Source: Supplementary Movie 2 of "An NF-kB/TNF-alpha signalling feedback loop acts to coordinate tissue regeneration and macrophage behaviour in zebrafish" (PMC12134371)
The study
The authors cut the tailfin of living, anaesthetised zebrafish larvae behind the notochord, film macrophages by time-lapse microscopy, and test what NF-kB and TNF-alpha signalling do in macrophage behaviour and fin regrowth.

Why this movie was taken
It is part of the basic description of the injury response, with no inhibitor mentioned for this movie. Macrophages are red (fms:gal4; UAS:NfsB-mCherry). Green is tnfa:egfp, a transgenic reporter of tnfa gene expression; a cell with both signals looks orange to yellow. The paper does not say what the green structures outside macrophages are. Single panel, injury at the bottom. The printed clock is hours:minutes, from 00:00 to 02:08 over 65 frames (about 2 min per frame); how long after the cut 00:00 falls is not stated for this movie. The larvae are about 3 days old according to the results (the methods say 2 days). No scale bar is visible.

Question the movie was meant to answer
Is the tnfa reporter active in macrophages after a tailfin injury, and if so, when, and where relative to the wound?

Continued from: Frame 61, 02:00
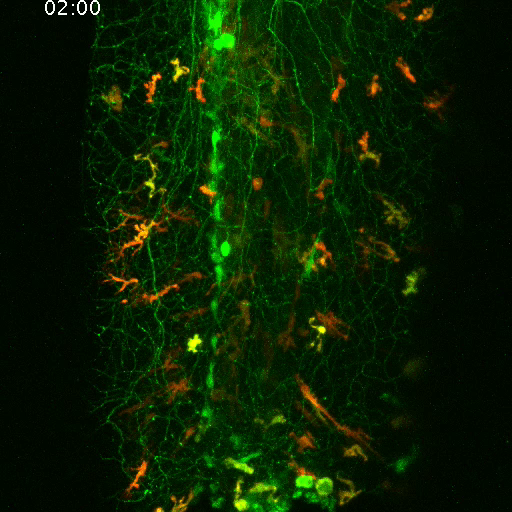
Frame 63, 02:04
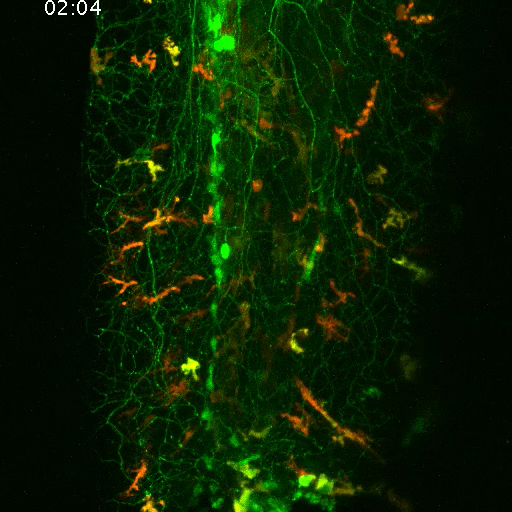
Recruitment now looks less one-way, because four macrophages on one side of the anterior fin, two mCherry-dominant and two double-positive, crawl headward within four minutes while neighbouring cells stay put. That is active movement away from the cut, whatever their reporter state, and it may reflect weakening or competing cues. On the opposite side, mCherry-dominant cells still advance, and a touching pair parts, the reporter-richer one tailward, with no visible signal exchange.

The strongest double-positive macrophage resumes a steady tailward crawl, so its rounding was a pause. Another leaves a branched mCherry cell, stretches sideways, then hooks, keeping its own reporter. An mCherry-dominant macrophage probably detaches tailward from the elongated mCherry-negative cell, so that attachment is reversible.

At the margin, the large rounded reporter-rich cell turns irregular, making a stably rounded dying cell less likely. A weak double-positive macrophage climbs headward along the long stretched cell. At the side of the cut, the macrophage that was reporter-poor until 01:34 is partly outside the field, but what is visible is about 0.65 reporter to mCherry, so its activation is sustained.

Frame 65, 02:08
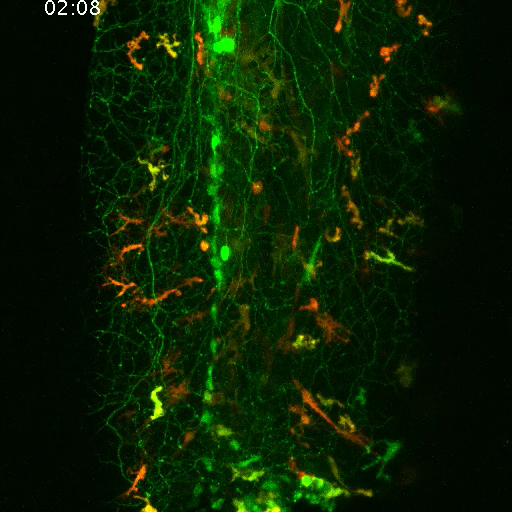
Reporter-positive macrophages are still moving, with direction set cell by cell. The strongest one speeds up tailward, throwing out parallel ridges like ruffles before stretching toward the cut and the fin edge. It is the cell that entered reporter-poor at 00:32; its reporter now exceeds its mCherry signal. A mixed-signal macrophage peels off the branched mCherry cells toward the midline, leaving them reporter-poor, so that signal was its own. Others redistribute around the elongated mCherry-negative cell, one curling nearby, while an mCherry-dominant neighbour stretches tailward.

In the anterior fin, two of the headward-moving cells continue while two nearly stop. On the other side, another mCherry-dominant cell enters from the trunk, so recruitment has not clearly ended. A branched mCherry-negative cell moves into the wound region, and a weak double-positive macrophage slides sideways just inside it.

Overall, tnfa:egfp is active in a subset of macrophages. Some carried it on arrival, whereas others gained it in view over tens of minutes, either far from the cut or at it. Stationary branched cells and fresh recruits stay reporter-poor, so the rise belongs to particular cells and is not a change in imaging.

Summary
In the cut fin, a mobile macrophage population crawls through the tissue while a branched mCherry population largely stays put. At 00:00 few macrophages are near the wound, and one distant cell clearly carries both signals. Fast tailward crawling is visible by 00:08, and the first clear arrival at the cut comes at about 00:18. From 00:36 more macrophages enter from the trunk side, including reporter-positive ones at 00:46. They repeatedly stretch, curl, reverse and touch one another, which suggests noisy guidance by local and wound cues. Reporter-rich macrophages reach the margin by 01:04, gather there around 01:24–01:30, and keep exchanging with the surrounding fin; some move headward by 02:04.

Reporter rises within individual macrophages over tens of minutes. The share of mCherry-labelled area with high reporter grows from about 0.1 to 0.3 across the field, and from near zero to over half beside the wound, while stationary branched cells do not change. The whole fin also shifts slowly tailward, less at the cut than farther forward, so small tailward displacements are not migration.

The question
Yes, in a subset, with two histories. Some macrophages are already on: the distant cell at 00:00 holds reporter at about 0.9 of its mCherry signal and reaches the wound at about 01:24. Others switch on in view. One enters the fin fold at 00:32 at the stationary-cell level (0.3), doubles by 01:16 and exceeds its mCherry by 02:08, without having touched the cut. One near the wound rises from 0.33 at 00:20 to about 0.6 at 01:04, beginning before it reached the edge. Another stays at 0.3 until it has been in the wound group, then climbs from 01:34 to about 0.6 at 01:52. mCherry does not rise with reporter in these cells, so focus does not explain the gain.

So activation occurs both at the wound and far from it, and wound contact is not required. EGFP lag means transcription began earlier than the visible rise. Time since injury is unknown; with another tnfa reporter line, uncut fins lacked signal, macrophages began to express it from 3 hours after amputation, and already activated ones arrived from 5 hours [PMC4521581]. This movie has no uncut control, so it does not itself prove dependence on injury.

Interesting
1. Branched mCherry cells in one fin fold keep their positions and stay reporter-poor from 00:00 to 02:08, while mobile cells include the reporter-rich ones. They could be resident macrophages or xanthophores. I am confident of the behaviour, not the identity. Test with mpeg1 and pigment-cell markers.

2. Two kinds of bright reporter-positive cell reshape at the margin. The curling, ring-like one (01:48–02:00) has faint mCherry and is probably a macrophage with high reporter; a faster one (01:52–02:00) has essentially none and may be a neutrophil. I am fairly sure of the difference in mCherry, not of the identities. Test with mpx and mpeg1 reporters, and with tnfa in situ hybridisation.

3. A macrophage switches on more than half the imaged fin away from the cut, while neighbours and fresh recruits stay off. A systemic or diffusing cue acting on a responsive subset could explain it, as could a delayed response to signals met before it entered the field. I am confident of the rise and its place, not the cause. Test by tracking and photoconverting macrophages from before injury, and imaging a short-lived tnfa reporter in cut and uncut larvae.

